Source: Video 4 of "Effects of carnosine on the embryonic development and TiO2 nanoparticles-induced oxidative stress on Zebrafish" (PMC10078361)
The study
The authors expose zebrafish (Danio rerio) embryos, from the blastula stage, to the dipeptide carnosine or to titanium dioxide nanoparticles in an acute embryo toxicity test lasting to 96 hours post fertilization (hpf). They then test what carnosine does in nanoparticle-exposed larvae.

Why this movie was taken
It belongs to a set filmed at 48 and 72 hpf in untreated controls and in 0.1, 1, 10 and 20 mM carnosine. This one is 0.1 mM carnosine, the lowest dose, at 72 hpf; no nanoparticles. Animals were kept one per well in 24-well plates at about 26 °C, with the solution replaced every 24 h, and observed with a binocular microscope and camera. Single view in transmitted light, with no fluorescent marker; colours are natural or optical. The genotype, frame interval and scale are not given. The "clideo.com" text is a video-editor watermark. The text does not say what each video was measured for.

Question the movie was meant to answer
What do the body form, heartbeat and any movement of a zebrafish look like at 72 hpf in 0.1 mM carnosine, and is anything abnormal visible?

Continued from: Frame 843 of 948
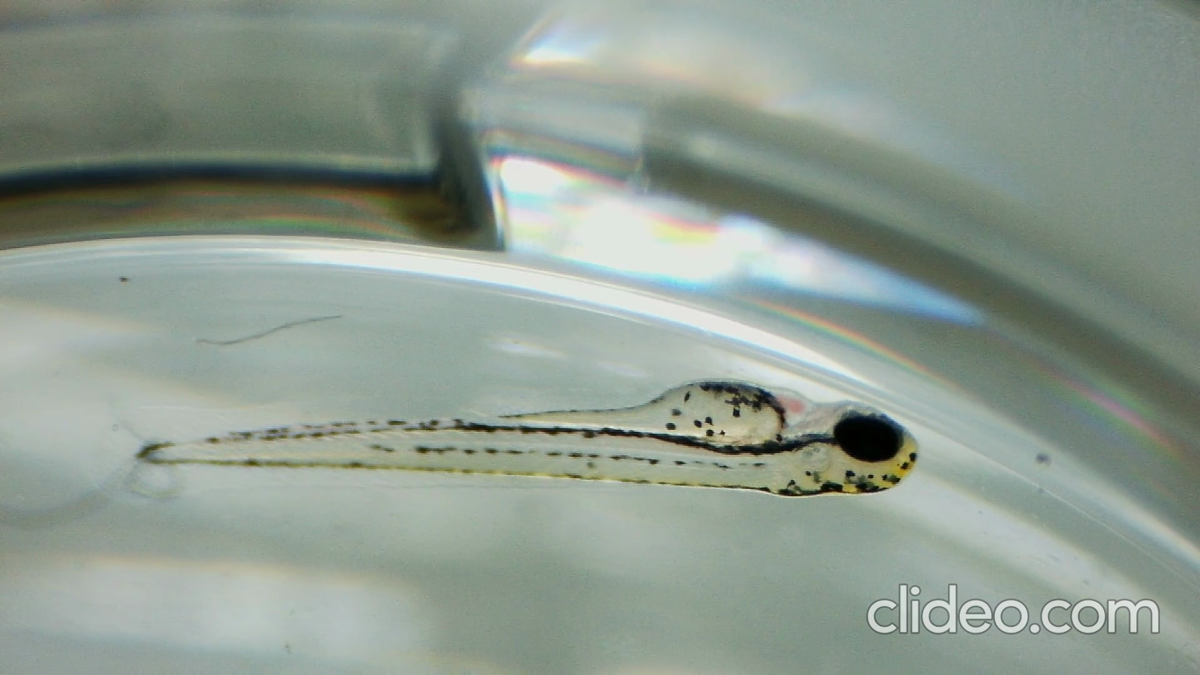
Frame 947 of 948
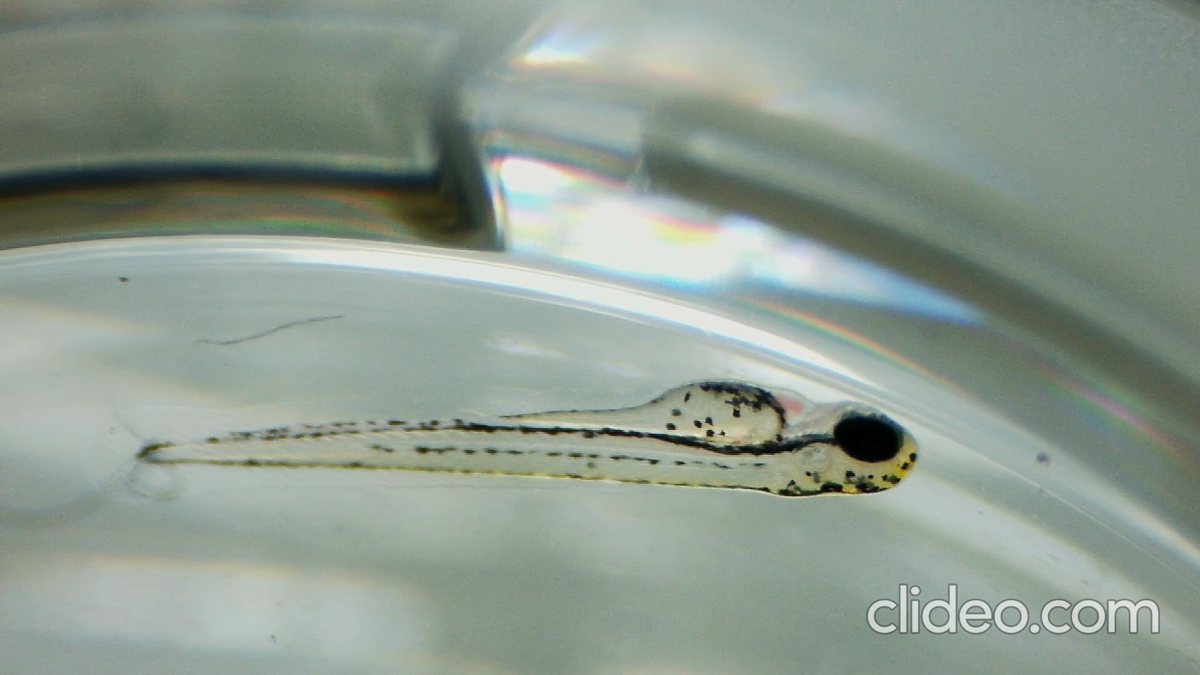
The heart pumps to the end of the recording without a missed beat, while the larva never leaves its resting state. The blood still alternates between the yolk margin and a little farther forward, now about once every 5.6 frames against 5.4 at the start, or roughly 170 beats in all. This drift of about 3% may be slight cooling or settling of the animal, but a change in camera timing is also possible, and sampling every second frame leaves the true period open. Averaged over many beats, the forward patch empties quickly and refills more slowly, as a ventricle would if the 5.6-frame reading is right. The chamber walls remain unresolved.

The trunk myotomes show no bend, and the tail tip, eye and jaw hold their places. With no touch given, this stillness cannot separate ordinary rest from reduced motor drive. The straight axis, retained yolk, pigment pattern and unswollen pericardium show that this larva built a grossly normal body in 0.1 mM carnosine. One animal without its control cannot show whether carnosine changed growth, heart rate or activity, or protected against oxidative stress.

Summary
This hatched zebrafish larva lives on yolk while its organs begin to work, with a regularly beating heart and little need to swim. Times are frame numbers because no interval is given. At frame 1 the body is already built: a straight axis, a rounded yolk with its extension, a pigmented retina, an otic vesicle, melanophore stripes and yellow xanthophore pigment on the head. From frame 1 to 947 the blood between yolk and eye alternates between the yolk margin and a patch slightly farther forward, about once every 5.4 frames at the start and 5.6 at the end. That makes roughly 170 beats with none missed. The two places fill and fade in opposition, without lasting pooling, which fits atrium and ventricle working in turn although their walls are unresolved. The trunk myotomes never visibly bend; the displacement at frames 119–123 is shared by the debris, so the view moved. As known from other work, pacemaker cells at the venous inflow drive the beat without spinal input (PMC3473062), so the heart can work while the trunk rests.

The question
The movie answers partly. Body form is answered best: frames 1 to 947 show a straight axis, retained yolk, well-formed eye and pigment pattern, and no obvious pericardial or yolk swelling, so no gross abnormality is visible. Heartbeat is clear and regular throughout, but beats per minute cannot be given without the frame interval, and sampling every second frame cannot exclude a period of about 3.2 frames. No body movement appears; very brief twitches could be missed and no touch was given. One larva cannot show whether 0.1 mM carnosine changed anything. In the 72 hpf control clip the heart is a still, blood-filled patch with no detectable regular beat, so that clip is no reference for heart rate. In the 1 mM clip the heart beats about once every 5.4 frames, but its frame timing is unknown too.

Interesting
First, the beat appears to slow by about 3% during the clip. Slight cooling on the microscope, settling after handling or camera timing could each do this; I favour cooling, with low confidence. In other work hearts at 72 hpf beat about 171 times a minute at 27 °C (PMC13262856), which would make this clip about a minute long. Time-stamped filming on a heated stage would test both.

Second, the larva stays on its side and at rest. This could be ordinary rest, since swimming episodes are infrequent at 2–3 days (PMC7029186), or reduced motor drive; I favour rest, with moderate confidence. Touch tests and longer tracking beside controls would separate them.

Third, the larva is free of its chorion although raised at about 26 °C. Standard temperature scaling puts 72 h at 26 °C near 62 h at 28.5 °C, within the usual hatching window. Hatching therefore seems not to be delayed, but its time was not seen, and one animal cannot show an effect. Hourly hatching counts across doses would test this.

Fourth, a faint strand or loop lies at the tail tip throughout, and none is evident in the control or 1 mM larvae at 72 hpf. It may be snagged debris, which might hinder the tail, or a fold of the transparent fin fold. My confidence is low. Higher magnification, gentle rinsing and a repeat touch test would distinguish these possibilities.

